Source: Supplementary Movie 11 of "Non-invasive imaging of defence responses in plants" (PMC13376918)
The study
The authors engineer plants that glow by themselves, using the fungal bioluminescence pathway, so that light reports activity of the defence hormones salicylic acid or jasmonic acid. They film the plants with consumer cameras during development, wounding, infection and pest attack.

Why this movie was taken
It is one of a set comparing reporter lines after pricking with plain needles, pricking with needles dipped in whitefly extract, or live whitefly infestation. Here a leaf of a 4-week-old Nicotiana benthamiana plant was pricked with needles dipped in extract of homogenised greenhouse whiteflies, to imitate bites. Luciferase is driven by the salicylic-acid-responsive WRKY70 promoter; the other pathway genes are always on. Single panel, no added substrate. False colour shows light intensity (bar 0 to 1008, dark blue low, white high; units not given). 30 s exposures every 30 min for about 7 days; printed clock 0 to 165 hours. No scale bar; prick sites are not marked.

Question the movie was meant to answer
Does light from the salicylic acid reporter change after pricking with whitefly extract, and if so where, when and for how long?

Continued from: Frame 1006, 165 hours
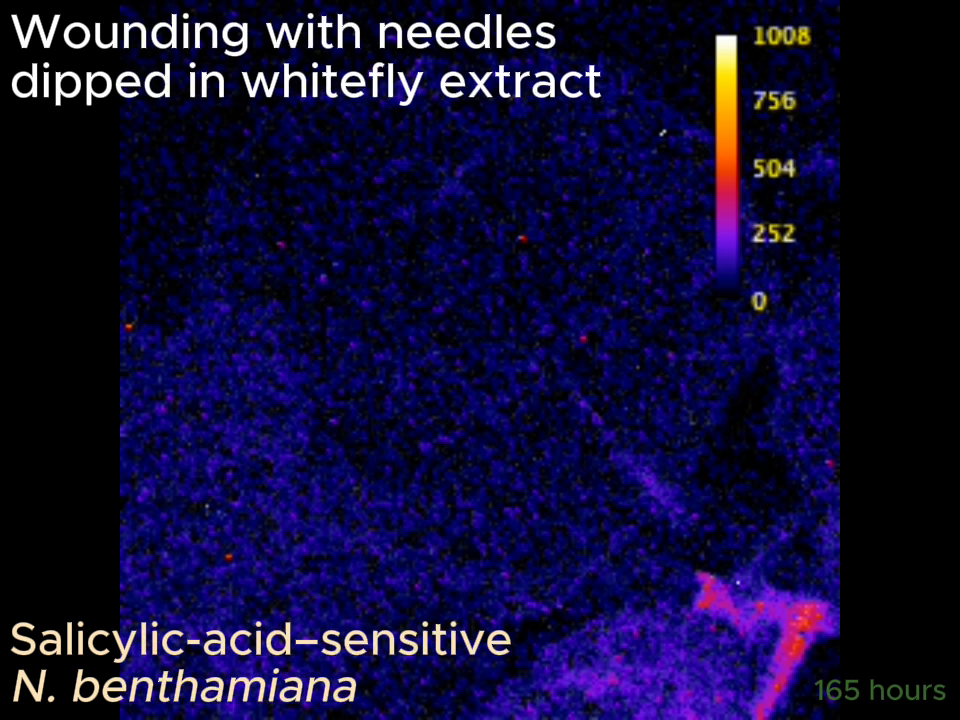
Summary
The leaf makes its own luciferin from caffeic acid through always-on fungal enzymes, while the WRKY70 promoter controls luciferase. Light therefore reflects both salicylic acid signalling and luciferin supply. At 0 hours the veins dominate. Cells at discrete points, mostly in the distal blade and probably at the pricks, begin glowing at about 7–9 hours, and seven foci reach about 500–750 units by 15–19, while the veins dim slightly. Most foci then decline, but one strengthens until 26 hours, others start at about 37–47 hours, and several widen until about 45–55, as neighbouring cells probably join. From 65 to 105 hours the foci fade to a haze, as companion constitutive-luciferase leaves also dim. From about 118 hours veins, blade and old foci recover gradually, while the stem junction appears abruptly near 122, probably uncovered by leaf movement. The foci fade again after 137 hours and are indistinguishable from the blade by 165, while the stem junction still emits 400–500 units.

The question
Mostly answered for this leaf. Light rises after pricking, in small foci and not leaf-wide. It appears at about 7–9 hours, is mostly strongest at 15–20, and wanes over three to four days with a brief return near 120–137. The 0-hour frame lacks these foci; 15 hours shows them strong, 55 widened, 85 faint, and 165 gone. The stem also brightens, but no systemic response can be established. Prick sites are unmarked, so matching foci to wounds is an inference. The plain-needle companion has only a few small spots, none above about 400 units, some present from the start, so the extract probably strengthens the response. In the constitutive companion, extract pricks stay dark with faint rims, so luciferin supply alone is unlikely to make the early foci. Each treatment is one leaf, and the plain-needle leaf's veins barely glowed at the start, so replicates are needed.

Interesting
1. Foci start at different times and some widen to about 55 hours. Neighbouring cells may be recruited by salicylic acid or another signal, or microbes from the extract may be growing. I am confident of the timing and widening, but unsure of the cause. Late starts also occur in the live-whitefly companion. Compare sterile-filtered extract, plate microbes from the punctures, and test plants expressing the salicylic-acid-degrading enzyme NahG.

2. Old foci and veins recover from about 118 hours. The constitutive and live-whitefly companions turn upward within an hour or two of this, suggesting a shared rhythm or treatment, but the constitutive blade gains only about 15%. Renewed luciferin may reveal leftover luciferase, leaf angle may change, or salicylic acid may rise again. I favour a shared trigger, but am unsure how it acts. Add luciferin during the decline, measure WRKY70 transcripts and salicylic acid, and log watering and handling.

3. Veins dominate at 0 hours, about ten times the blade here against 1.6 times in the constitutive leaf, and they dim here while the constitutive leaf brightens slightly. Vein cells may start with raised WRKY70 activity that subsides; competition with wounds for precursors is speculative. Film unpricked WRKY70 leaves, measure vein WRKY70 transcripts, and feed caffeic acid.

